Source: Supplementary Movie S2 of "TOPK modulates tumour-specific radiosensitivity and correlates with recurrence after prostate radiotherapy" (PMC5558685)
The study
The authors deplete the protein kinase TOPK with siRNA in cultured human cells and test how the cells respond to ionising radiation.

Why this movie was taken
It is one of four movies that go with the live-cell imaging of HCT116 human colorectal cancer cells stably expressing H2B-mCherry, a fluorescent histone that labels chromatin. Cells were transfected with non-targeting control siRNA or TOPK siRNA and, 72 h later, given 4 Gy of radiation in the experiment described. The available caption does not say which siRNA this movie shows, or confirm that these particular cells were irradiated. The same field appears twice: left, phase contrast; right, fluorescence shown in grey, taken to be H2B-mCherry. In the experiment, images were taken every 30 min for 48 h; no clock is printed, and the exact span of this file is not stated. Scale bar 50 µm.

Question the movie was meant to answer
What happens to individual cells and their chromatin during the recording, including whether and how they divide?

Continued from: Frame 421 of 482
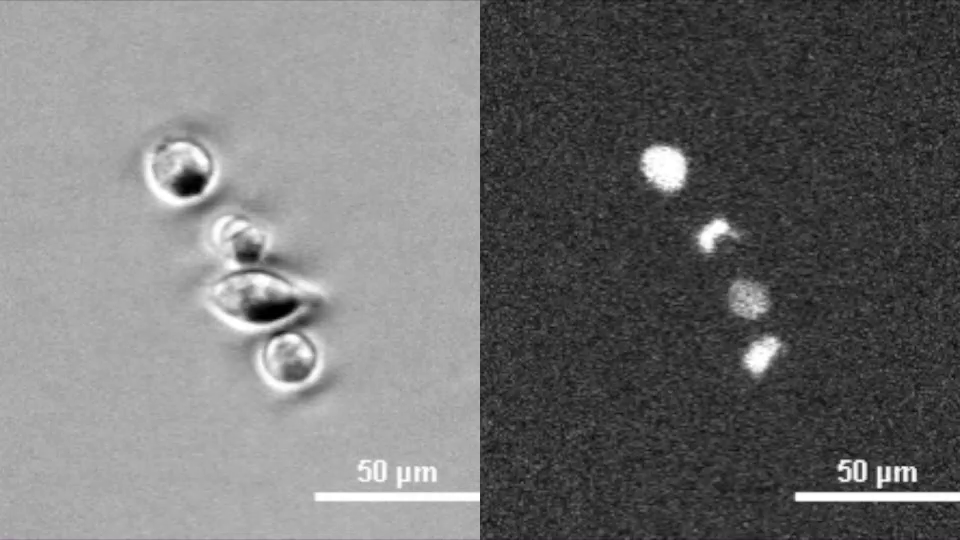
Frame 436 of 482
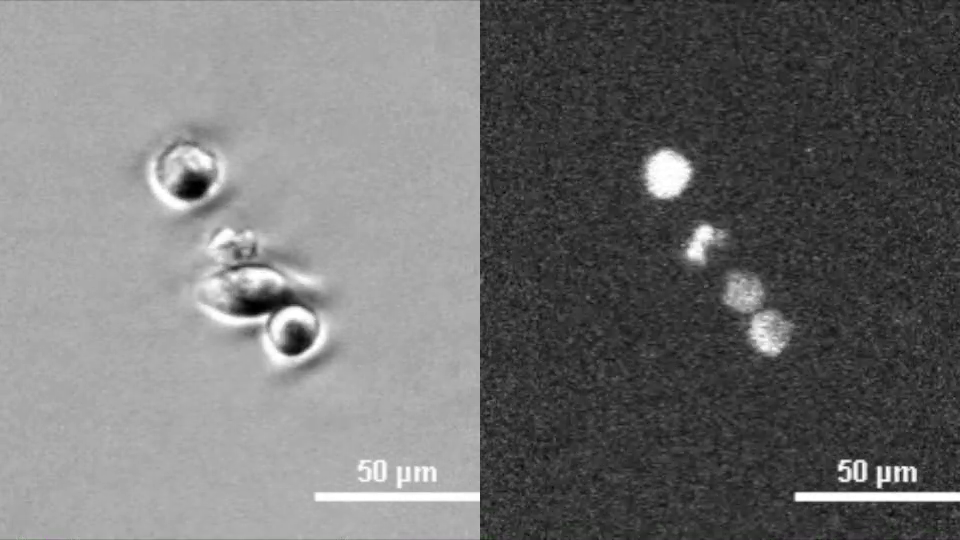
The rounder daughter of the later-dividing pair does not enter mitosis. Its compact, notched H2B-mCherry mass opens through an oval into a broad, dimmer disc, with no plate or chromatid separation, as the cell moves against its elongated sister. Chromosome condensation or death-related compaction, still possible last time, now looks unlikely. A flattened or indented nucleus tilting edge-on and then face-on explains it better, and this nucleus has made the same change before.

The abnormal daughter continues to degenerate. Its body collapses from two lobes into an irregular, granular remnant with little halo, while its chromatin stays bright and becomes lobed. The chromatin briefly looks like a bar, but faint signal on one side and the return to a lobed shape fit a bent mass turning, not a metaphase plate. Late apoptosis is increasingly likely, although separate nuclear fragments are still not resolved.

The smooth earlier-dividing daughter keeps its large, bright, round nucleus, now holding at least about 1.9 times the H2B signal of its mother just before mitosis. That is more than a normal G2 nucleus would need, so a prolonged G2 with continued reporter synthesis, or extra replication, is more likely than a simple G1 arrest. It is not visibly condensing, and none of the four daughters has divided again.

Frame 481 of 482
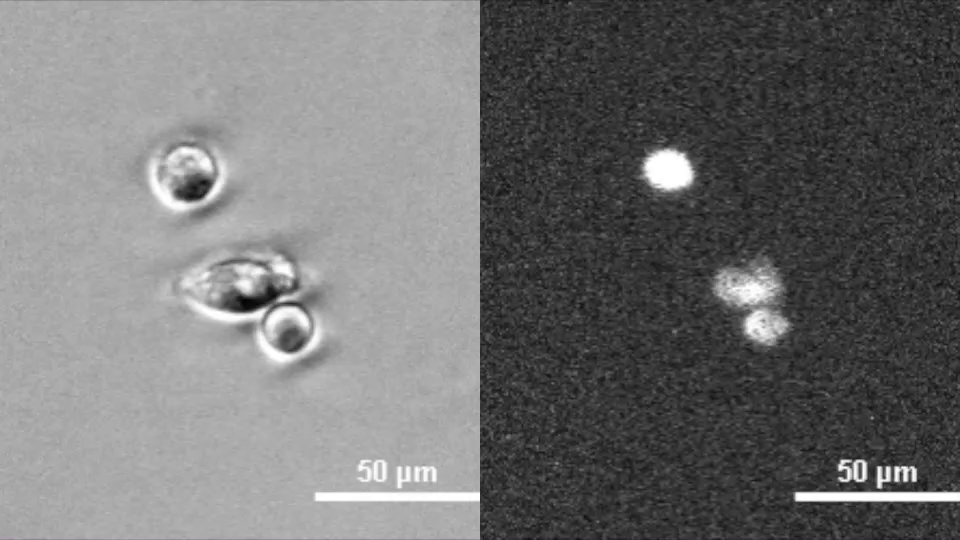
The abnormal daughter's remnant moves onto its elongated neighbour, and its chromatin loses the compact shape it had kept for so long. It remains a bright, bent H2B-mCherry mass through frame 461. At 464 it is already broader and dimmer as it frays onto the neighbour's edge, before it overlaps the neighbour's nucleus at 466, and by 469-471 it lies on the other side. Its share of the total signal hardly changes, so the chromatin has spread out or turned face-on rather than been lost. The neighbour may be dragging or starting to engulf this remnant, but at the end a rounded lobe still shows at its edge, so uptake is not established.

The other three daughters do not divide. The isolated one keeps a nucleus larger and far brighter than its mother's was before mitosis; its saturated signal could hide early condensation, but the outline stays broad and no plate appears. On a 48 h span they are now roughly 37 h past the second division, nearly two usual HCT116 cycles. Delay or arrest is therefore likely, through a p53-dependent response, poor attachment or both; the movie cannot assign it to radiation or TOPK loss.

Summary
HCT116 cells normally copy, condense and segregate their chromatin before cytokinesis; damage checkpoints can delay this, and damaged daughters may arrest or die. Here, two interphase cells each divide into two daughters with separate H2B-mCherry nuclei. Chromatids separate by frames 76 and 106 (about 7.5 and 10.5 h if the file spans 48 h). The daughters stay mostly rounded, touch, overlap and separate, probably through cell-cell adhesion with weak substrate attachment.

One earlier-born daughter blebs for a long time, then compacts its chromatin by frame 291 (about 29 h). It briefly looks rounder at frame 311, then keeps a bright crescent, shrinks and becomes a granular remnant, probably dying. By frame 481 (about 48 h) that remnant overlaps a neighbour. The other three daughters show no second division in about 37 h or more, so delay or arrest is likely. The file holds 193 different images, so 96 h is possible at 30 min each, but a companion movie of the same length shows a lineage dividing again after 80 images, which suits a 20 h cycle and a 48 h span.

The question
Answered for these cells, not for the treatment. Both founders divide once, with two poles and two daughter nuclei. The first forms a plate at frames 71-74 and separates at 76, with faint chromatin between the masses that is nearly gone by 79, probably a lagging piece or short-lived bridge. The second forms a plate at 96-104 and separates cleanly at 106. One daughter of the first founder probably dies without dividing again (frames 291-436), while its sister and two cousins remain undivided interphase cells to frame 481. The movie cannot establish the type of arrest or death. With four daughters and unconfirmed siRNA and irradiation, it cannot attribute these fates to TOPK loss or radiation.

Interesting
1. The founder whose chromatin lagged gives both of the most abnormal daughters: one blebs and degenerates, the other overfills its nucleus with H2B. Missegregated or damaged DNA could explain this, as could unequal adhesion. I am confident of the fates, fairly confident of the lagging chromatin in its single image, and unsure of the link. Track 53BP1 and p21 reporters with faster imaging through many sister pairs, scoring anaphase bridges against later fate.

2. The isolated daughter's total H2B signal rises more than threefold between about frames 250 and 436, to about twice its mother's level before mitosis, and its nucleus becomes larger than hers, without dividing. The elongated cousin gains only about a quarter. G2 delay, endoreplication or reporter accumulation could explain it. The rise is clear, and saturation makes it an underestimate; increased DNA content is only possible. Combine PCNA or FUCCI imaging with DNA-content measurement.

3. The degenerating cell holds crescent-shaped chromatin for many hours before its remnant joins a neighbour, and its H2B spreads there without being lost. This could be slow apoptosis or another death process, followed by attempted engulfment. Death is likely; its type and any uptake are uncertain. Use caspase-3/7 and permeability dyes, caspase inhibition, and confocal imaging with a pH-sensitive label.

